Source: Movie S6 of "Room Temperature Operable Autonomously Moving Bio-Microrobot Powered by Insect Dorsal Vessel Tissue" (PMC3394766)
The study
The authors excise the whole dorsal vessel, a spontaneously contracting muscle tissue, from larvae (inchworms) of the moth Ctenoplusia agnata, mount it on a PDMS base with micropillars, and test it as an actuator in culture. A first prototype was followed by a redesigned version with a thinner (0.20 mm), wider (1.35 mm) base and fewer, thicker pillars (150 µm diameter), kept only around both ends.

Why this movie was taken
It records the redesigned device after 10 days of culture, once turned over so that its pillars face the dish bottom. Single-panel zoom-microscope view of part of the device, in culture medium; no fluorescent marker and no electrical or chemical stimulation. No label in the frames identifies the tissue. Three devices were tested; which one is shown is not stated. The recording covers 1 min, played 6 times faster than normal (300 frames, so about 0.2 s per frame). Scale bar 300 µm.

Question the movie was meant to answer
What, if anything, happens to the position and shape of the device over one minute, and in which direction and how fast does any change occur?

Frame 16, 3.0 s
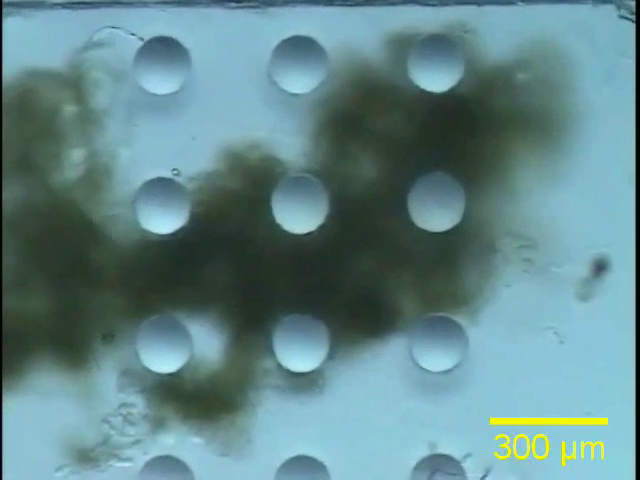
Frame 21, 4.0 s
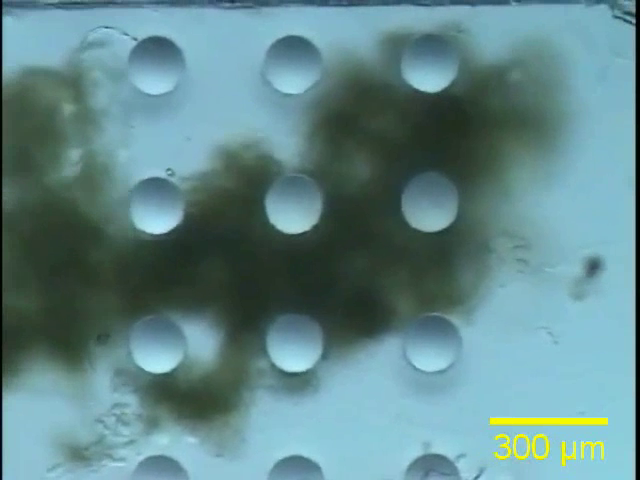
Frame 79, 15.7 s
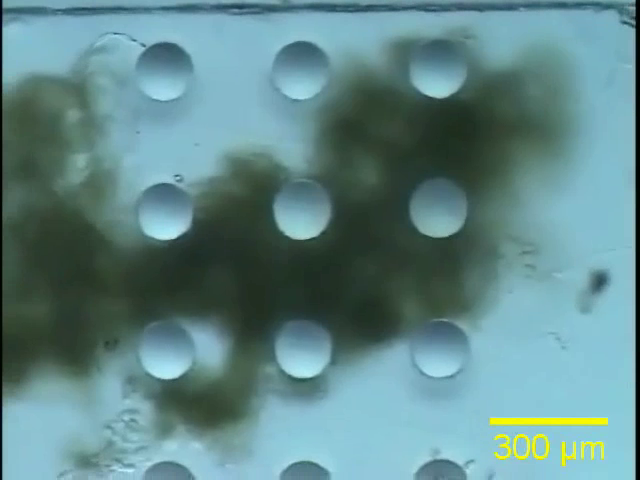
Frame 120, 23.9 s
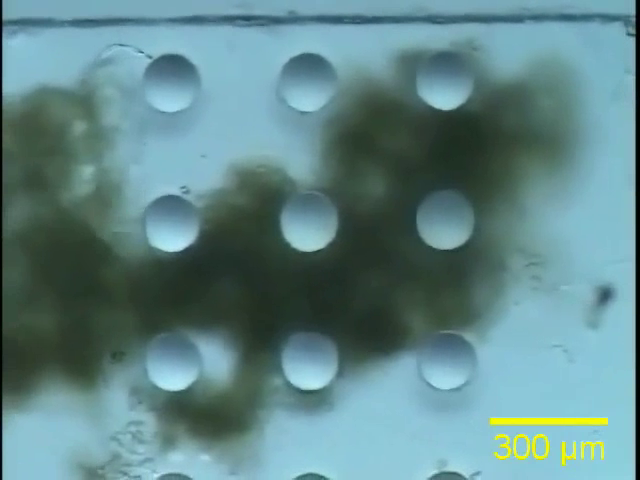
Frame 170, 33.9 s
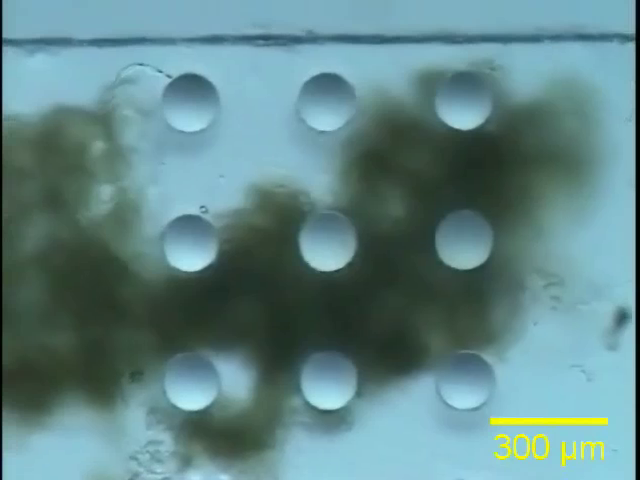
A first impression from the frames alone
The slow lobe contraction is phase-locked 2:1 to the device's sideways snap. Seen: noted lobe onsets (4.0, 11.8, 20.1, 27.5, 35.3, 43.5, 51.0, 59.0 s) average 7.86 s apart. Sideways snaps from about 3.2 to 58.2 s average about 3.93 s if the cycles near 26.7 and 30.7 s, which were not individually timed, are counted. The ratio is then 2.0 over seven lobe cycles. Each lobe swelling with a timed snap before it starts about 0.5 to 1 s after that snap, and the intervening snap has none. Independent pacemakers would be expected to drift apart, so this goes beyond the notes' 'several rhythms coexist'. Inference: one stretch of vessel probably follows another and responds to alternate beats, as in 2:1 conduction block or long refractoriness. Mechanical (stretch) triggering is the alternative. A lobe swelling also follows the weak base stroke near 50.6 s, which argues somewhat against triggering by base movement alone.

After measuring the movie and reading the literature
Insect heart tissue answers every second beat
In one caterpillar-heart robot filmed for a minute, a slow tissue contraction followed 8 of 8 alternate device twitches by about 0.76 s and none of the 7 twitches in between; why it skips is untested.

What could not be tested comes first: no calcium or voltage signal, no cut tissue, no imposed stretch and no movie of the other two redesigned devices exist here. The timing is measured; the cause is inferred.

The robot carries several rhythms at once. Tracking shows a leftward snap every 3.92 s, a rightward jerk every 2.38 s and a vertical oscillation near 1.35 s. With device motion removed, the tissue lobe between the middle pillars makes eight clean, long contractions 7.86 s apart.

The first reader's observation holds. A slow contraction begins 0.60-0.83 s after 8 of 8 alternate snaps and after none of the 7 between. The period ratio is 1.9995 ± 0.0073. When snaps come early or late the slow contraction does too (r = 0.83, shuffle p = 0.0036). The 2.38 s jerk drifts through all lobe phases, a built-in negative control. Lag to the preceding snap varies by 0.07 s, time to the next by 0.28 s, so the snap appears to lead.

Two corrections: the slow contraction also involves tissue at the left of the field, not just the lobe, and answered and skipped snaps look alike (map correlation 0.95), so the response alternates rather than the stimulus.

I infer a follower region still refractory at the intervening beat. In Movie S3, another device, a contraction travels along the vessel but fails downstream on 2 of 6 beats. After a full beat, attempts 43-44 frames later failed and one 45.6 frames later succeeded.

Several results weaken this. Those are three attempts, chosen after looking; failing beats follow longer lead intervals than some successful ones; and the S3 lead site itself relaxes earlier on failing beats. The lobe has some phase preference for the vertical rhythm (R = 0.66), so that rhythm is not a clean control. Strict 2:1 locking appears in none of the five other movies, and S1 shows unlocked rates. Mutually coupled pacemakers and stretch triggering remain possible. At 0.2 s per frame no conduction path is resolved in S6.

The paper reports regions contracting at different frequencies but analyses only locomotion in this movie. The nearest opened papers are the source itself and a fly-larva study describing a caudal pacemaker with follower myocardium; neither describes alternate-beat response in what I read. 2:1 block is textbook in vertebrate hearts. This is a well-measured new case of a familiar phenomenon, in one device.

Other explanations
1. Two mutually coupled pacemakers locked 2:1, about 18%. For: gives ratio 2 and shared jitter. Against: lag tight to the preceding snap only (0.07 v 0.28 s). Not excluded.
2. Mechanical (stretch) triggering by the snap, about 15%. For: lobe follows snap; some phase preference for the 1.35 s vertical motion (R = 0.66). Against: 2.38 s jerks of comparable size do not time the lobe (R = 0.26); it would still need refractoriness to skip beats. Direction-specific stretch not excluded.
3. One 7.86 s pacemaker giving two snaps and one slow contraction, about 6%. Against: no clear alternation in snap size or interval.
4. Passive bulge or tracking error, about 2%. Against: flat tip trace on 7 of 7 skipped snaps; plateau of about 1.8 s.
5. Chance near-integer ratio, about 1%. Against: surrogates 5e-5, shuffle p = 0.0036.

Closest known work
Nearest opened, same tissue: PMC3394766 (source). Same: regions of one dorsal vessel beat at different rates. Different: rates are unlocked; no integer ratio, no skipped beats.
PMC3368905 (opened, passages only): larval Drosophila heart has a caudal myogenic pacemaker and non-pacemaking myocardium. Same: source-follower layout. Different: the passages describe drug effects and arrhythmia, not alternate-beat response.
Abstract only, not opened: PMC4357036 (regional alternans, rabbit heart), PMC1513532 (human 2:1 AV block); PMC3195090 (model of excitation block turned to 1:1).
2:1 block is textbook cardiac physiology (established knowledge). Left as new: a measured 2:1 case in cultured moth dorsal vessel. Ten searches found no insect report, but older insect-heart work is largely outside this collection.

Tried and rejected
Pillar bending relative to the array: small, no separate rhythm. Stabilisation leak into the lobe: rejected, flat tip on skipped snaps. Thresholded lobe area: noisy and affected by exposure steps near 27.6 and 40.5 s; replaced by background-normalised darkness. Alternating snap size or interval: not seen. Onset map for a conduction path in S6: unresolved, 0.7-0.9 s. S1 pillar tracking: mostly near noise, no 2:1 seen. S3 label test: the (1,3) failing pair gives the largest of 15 splits (0.93, next 0.69, background 0.30), so at best 1 in 15, and chosen after looking. S3 patch tracking is sub-pixel and partly stepped; patches 6 and 7 show the late movement on beats 1, 3, 5 and 6 only, other downstream patches had no peaks above threshold. The S3 base tracks were noisy and are not used. The last S3 beat (frame 290) is cut off and not scored.

